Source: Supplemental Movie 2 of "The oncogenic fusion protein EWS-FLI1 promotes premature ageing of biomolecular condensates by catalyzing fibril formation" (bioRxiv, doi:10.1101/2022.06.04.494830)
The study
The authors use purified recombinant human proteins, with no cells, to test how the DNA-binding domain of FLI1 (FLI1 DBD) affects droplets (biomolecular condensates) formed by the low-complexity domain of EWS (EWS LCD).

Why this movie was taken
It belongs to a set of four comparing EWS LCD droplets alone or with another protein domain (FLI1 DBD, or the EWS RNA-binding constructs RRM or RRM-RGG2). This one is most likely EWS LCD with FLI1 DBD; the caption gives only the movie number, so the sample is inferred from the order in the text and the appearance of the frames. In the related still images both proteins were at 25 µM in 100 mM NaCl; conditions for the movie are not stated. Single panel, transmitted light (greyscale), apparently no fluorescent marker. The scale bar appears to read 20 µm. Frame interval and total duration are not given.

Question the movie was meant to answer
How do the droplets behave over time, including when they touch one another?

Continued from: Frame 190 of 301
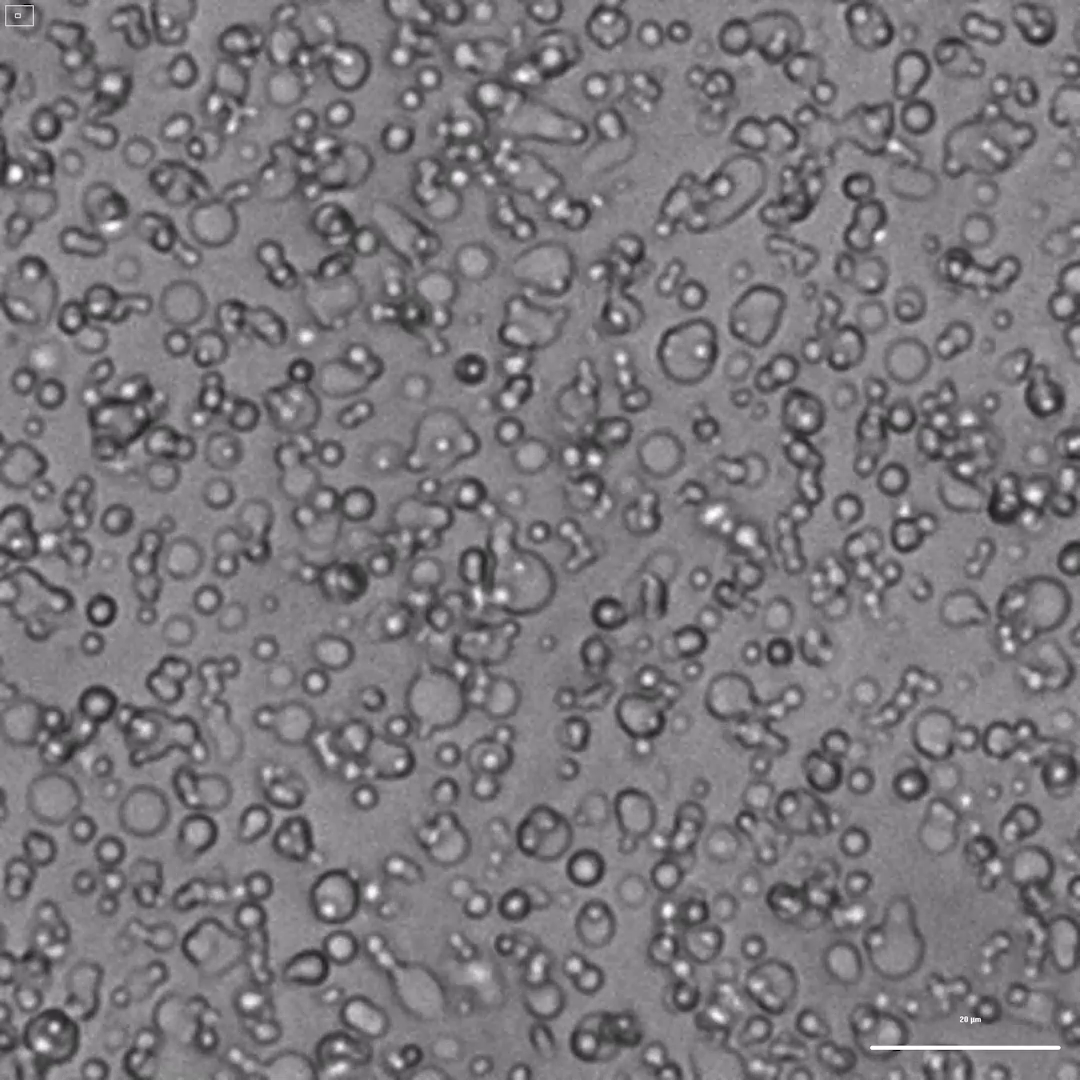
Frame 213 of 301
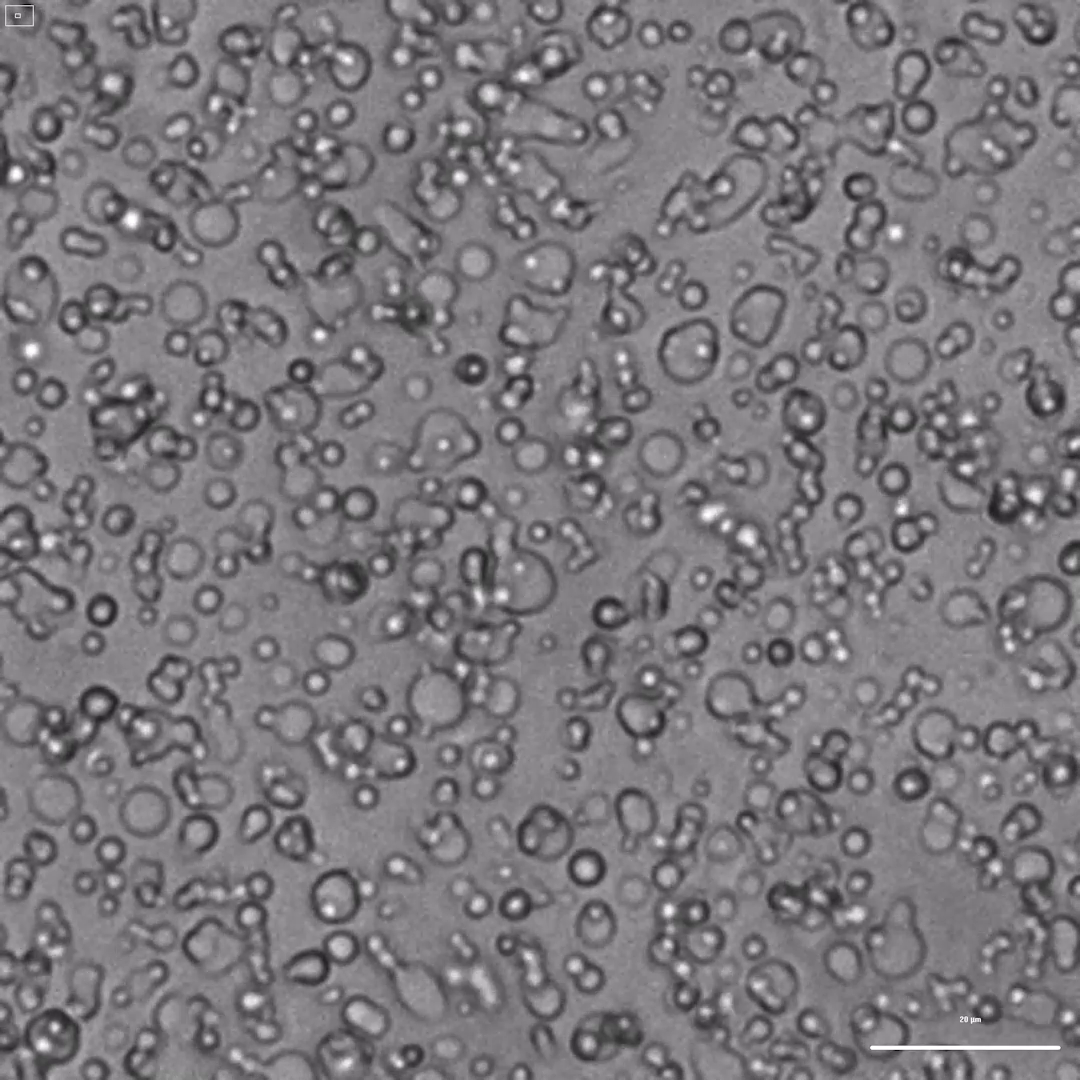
A lobed cluster settles as a bent chain and then stops changing, while other mobile bodies slide off the droplets they had covered. Below centre, the small lobes left by the rocking rod spread by about frame 201 into a bent chain of lobes about 7 µm long that by frame 213 runs from a small ringed droplet toward a round condensate. Its lobes had stayed distinct while it was still rocking, so the glass alone did not create them, and slow rearrangement of LCD contacts is the simpler cause.

Beside the dark droplet, below and right of centre, the striped appearance resolves by about frame 205 into a round pale droplet, apparently unchanged, with a two-lobed body at its far side. The two-lobed body has crossed the pale droplet without merging, and its own two lobes have not merged either.

In the upper left, nearer the edge than the droplets that crossed earlier, a different ringed droplet has a bright companion. That companion swings from below it to the side by about frame 204, now lying between it and a neighbouring chain. This could be a bridging contact, but overlap at different heights is equally possible. Near the left edge, a diffuse droplet sharpens into a compact bright spot, most simply sinking through focus. FLI1 DBD's contribution remains unseparated.

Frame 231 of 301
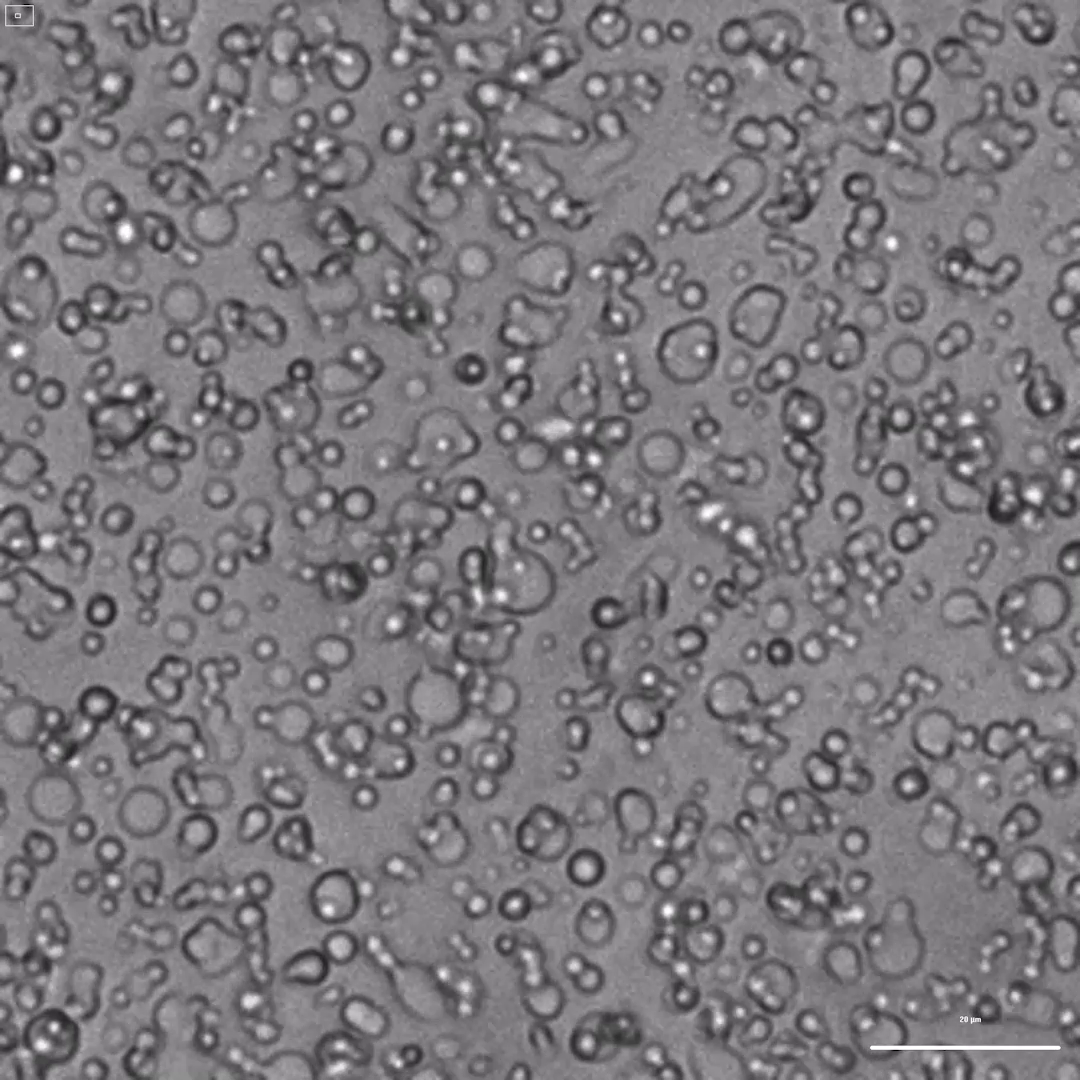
Clusters still suspended in solution keep settling and turning without compacting, while the settled condensates show no measurable relaxation: the teardrops, necked chains and large neighbours keep their outlines.

The clearest arrival is beside the pear-shaped condensate near the lower edge, left of centre, where a bright, blurred, elongated body sharpens into a cluster of small lobes. It probably sank into focus already lobed. If those lobes are joined, they had not merged before arrival, which favours slow flow in the LCD network over surface pinning alone.

Below and right of centre, the droplet that has been moving over a large ringed condensate and its small neighbour slips between them by about frame 216. By frame 222 it lies between the small droplet and a third one, so the group briefly looks like a single lobed body. The hosts keep their separate outlines. Beside the dark droplet, the two-lobed body next to the pale droplet swings to a new angle without its lobes merging. Near the centre, a blurred, elongated body drifts beside a pair of bright droplets, with no visible coalescence.

Any FLI1 DBD effect remains unseparated.

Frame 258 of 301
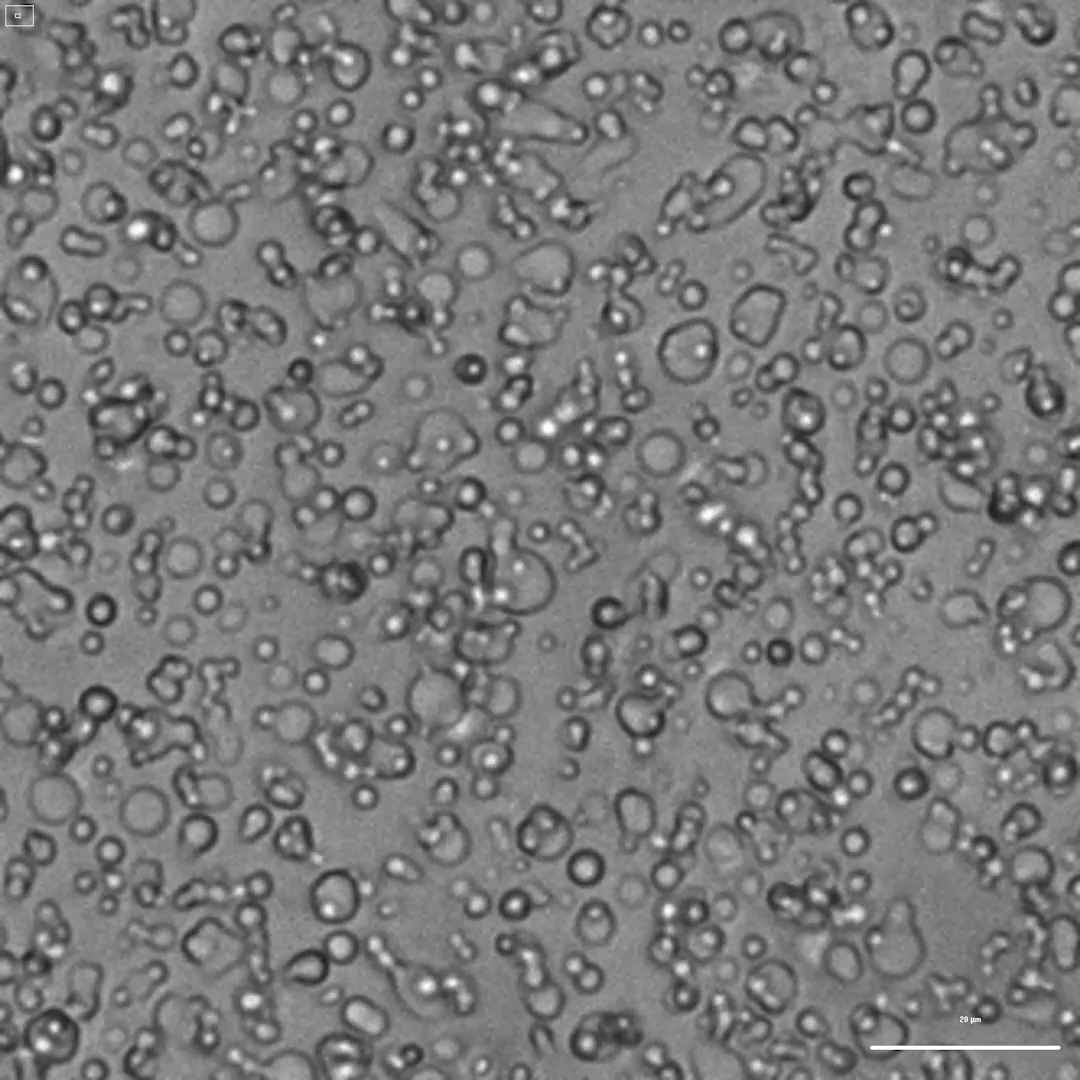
Droplets in suspension are changing partners and settling beside condensates on the glass, still without clear coalescence. In the upper left, near the edge, the bright droplet leaves its ringed partner and comes to lie against the end of the neighbouring chain, while the ringed body stays behind. The two were therefore probably never firmly joined.

Near the centre, the blurred, elongated body tilts by about frame 240 and resolves into two bright lobes beside a short upright chain, where it stays. It probably arrived already lobed and has lodged there, enlarging the cluster without compacting it. Left of and below centre, a diffuse bright body comes in beside the lower right edge of a large settled condensate about 6 µm across and brightens there, a new candidate for contact. At the left edge, the bright spot moves onto a small droplet, although overlap at different heights would look the same.

The bent chain below centre, the rod near the centre and the older teardrops, necks and large neighbours show no measurable relaxation. Slow LCD rearrangement and pinning to the glass both still fit, and FLI1 DBD's contribution is not isolated.

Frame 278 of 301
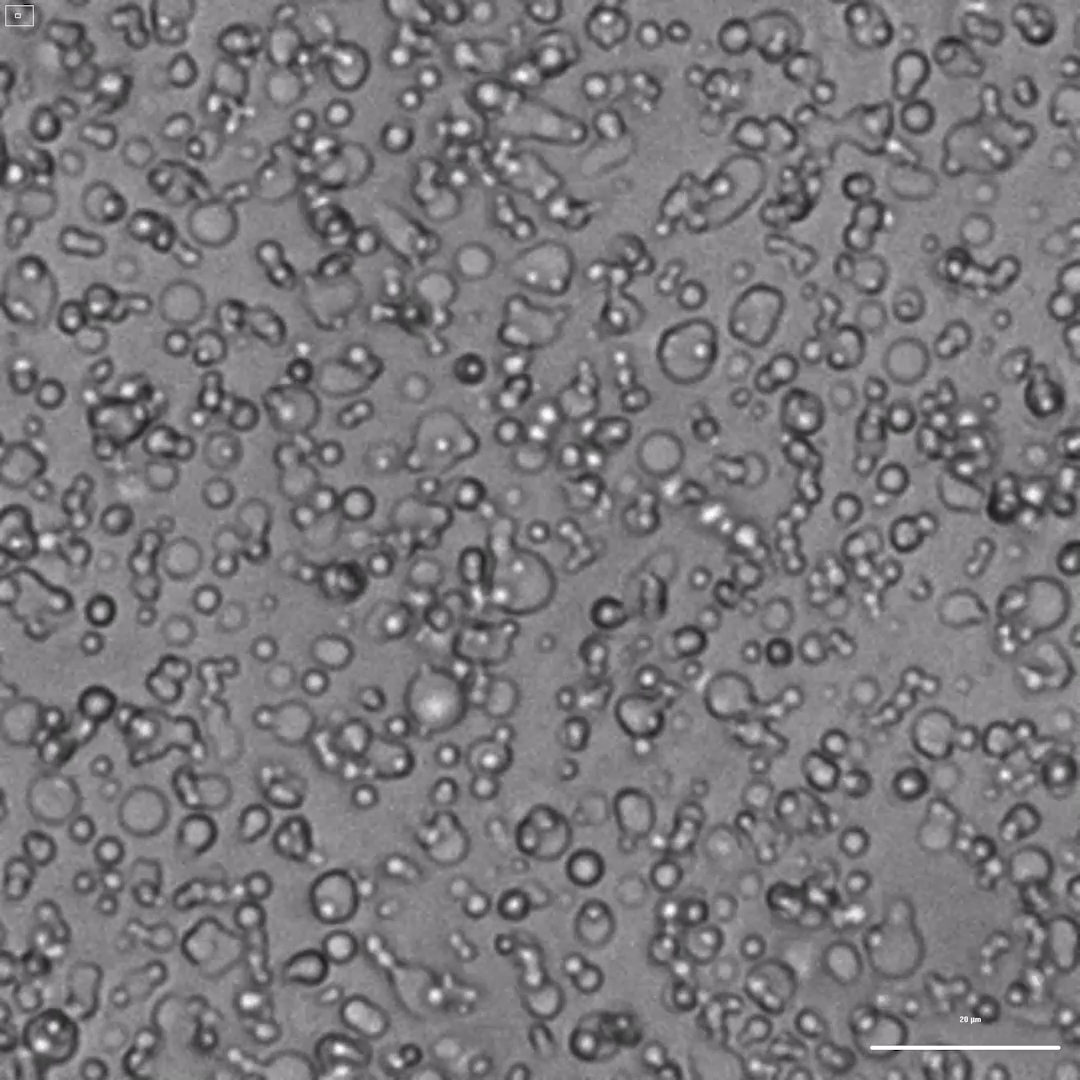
A suspended droplet is moving over a large, settled condensate left of and below centre, without yet merging with it. The bright, blurred body begins at the condensate's lower right edge, shifts onto it by about frame 265, and lies over its middle by frame 278. The condensate's rim stays much the same size, and the bright body remains distinct, so it probably rests on or floats above the condensate. Absorption should eventually erase the bright body and enlarge its host; neither is visible.

In the upper left, the bright droplet at the end of the chain dims into a dark-rimmed lobe, consistent with settling there and lengthening the chain. Right of centre, a faint streak sharpens into a short rod in line with a row of bright lobes, then dims, so attachment is uncertain.

Older necks and teardrops show no measurable relaxation. Capture still appears to outpace coalescence, but slow LCD rearrangement, glass adhesion and any FLI1 DBD effect remain unseparated.

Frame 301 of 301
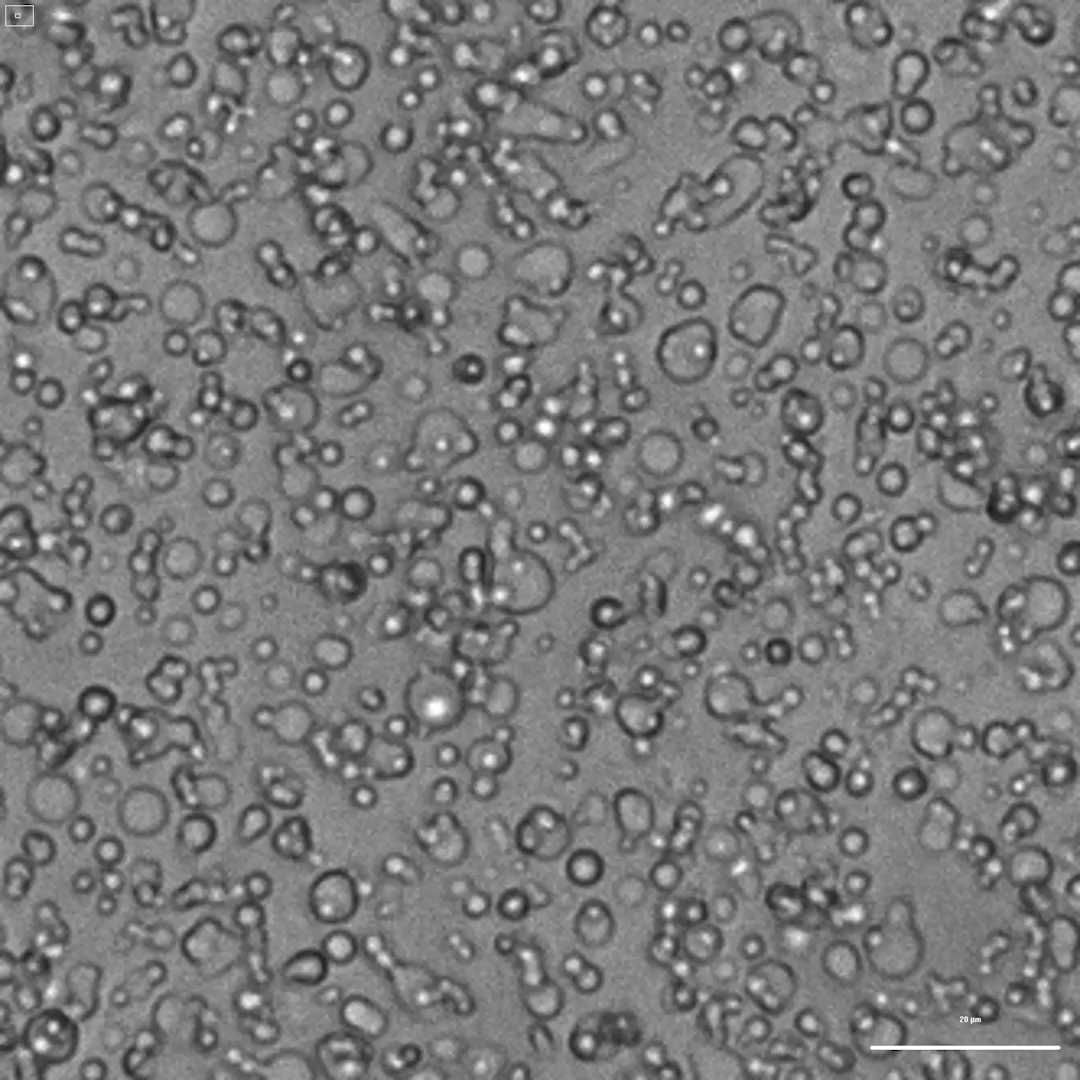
The suspended droplet over the large, settled condensate left of and below centre has probably sunk closer to it, yet they still have not visibly merged. Its diffuse glow stays over the host until about frame 293, then tightens into a compact, bright spot by about frame 297, while the host's rim keeps its diameter of about 6 µm. The tightening fits a droplet sinking through focus; absorption should instead erase it.

Elsewhere, droplets keep adding to clusters. In the upper left, small lobes now seem to bridge the ringed droplet and the neighbouring chain, and the bright cluster beside the lower pear-shaped condensate dims into a tail-like row, probably by turning or settling.

Teardrops, necked chains and large neighbours end much as they began, so droplets gather far faster than they round up. In the companion movie that is probably EWS LCD alone, droplets that merge lose their neck within one or two frames, and no neck here behaves like that. This points to a network that resists flow, possibly because FLI1 DBD strengthens it, provided the movies share a similar frame interval and surface. A droplet resting on its host is weaker evidence, because there too droplets lie together for many frames before they merge.

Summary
EWS LCD, probably with FLI1 DBD, has separated into protein-rich droplets in a dilute solution. EWS LCD condensation is driven mainly by its tyrosines, and fresh droplets of it alone are liquid (PMC10634919). Surface tension favours merging and rounding, while network viscosity or elasticity and adhesion to the glass resist it. At frame 1, round droplets, dumbbells, chains and teardrops already cover the surface. The settled bodies keep these shapes, with no measurable relaxation to frame 301.

Change comes from mobile droplets that sink, tumble, wander over settled ones and sometimes lodge. At frames 114–120 a droplet docks onto an oval near the centre, making a rod that stays unrounded to 301. A three-lobed chain above the scale bar (from about 120) and a bent chain below centre, about 7 µm long (from 213), also persist. Other droplets cross or lie over hosts without being absorbed: in the upper left (88–156), below and right of centre (164–301) and on a large condensate (262–301). Capture outpaces rounding.

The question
Largely answered for this sample. Droplets settle, drift and gather into lobed clusters; none fuses and rounds up. The docking at 114–120 may be partial fusion arrested as a rod. The best evidence is the persistence of necks and teardrops (frames 1, 141, 301) and of newly built bodies (rod 120–301, bent chain 213–301). In the companion movie that is probably EWS LCD alone, touching droplets merge, losing their neck within one or two frames, as at frames 179–180 and 221–223; in the next companion, two mergers become round as fast. One merged body in the probable LCD-alone movie stays oval afterwards, so glass may pin outlines there, yet it did not preserve the neck. Slow or arrested flow in the network is therefore the likeliest reading here, and FLI1 DBD the likely cause if the sample order is right. Frame intervals and surface treatment are not given, so no rate can be calculated and the comparison is not strict. Droplets lying together without merging are weaker evidence, because overlap at different heights mimics touching and, in the probable LCD-alone movie, one pair stays close for over 200 frames before merging.

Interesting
1. Large, smooth condensates about 5–7 µm across coexist with small lobes that stay separate. Early droplets may have fused readily and later stiffened, though growth or spreading on the glass could also make large bodies. Moderately unsure; test by imaging from mixing onward, with FRAP and optical-trap fusion at different ages.

2. Droplets gather into rows of beads, as in the upper left and near the centre by frame 301, whereas droplets in the three companion movies stay mostly round and separate. Sticking without rearrangement could build open, gel-like networks. The contrast is clear, but true joining is less certain in some rows; test with labelled droplets in confocal z-stacks, and see whether gentle flow breaks them.

3. Pale, faint-rimmed bodies sit beside dark-rimmed, rounder ones throughout. They may differ in wetting, height or protein composition. The difference is clear, the cause uncertain; test with two-colour labelling of EWS LCD and FLI1 DBD, side-view imaging and passivated glass, which would also test pinning.

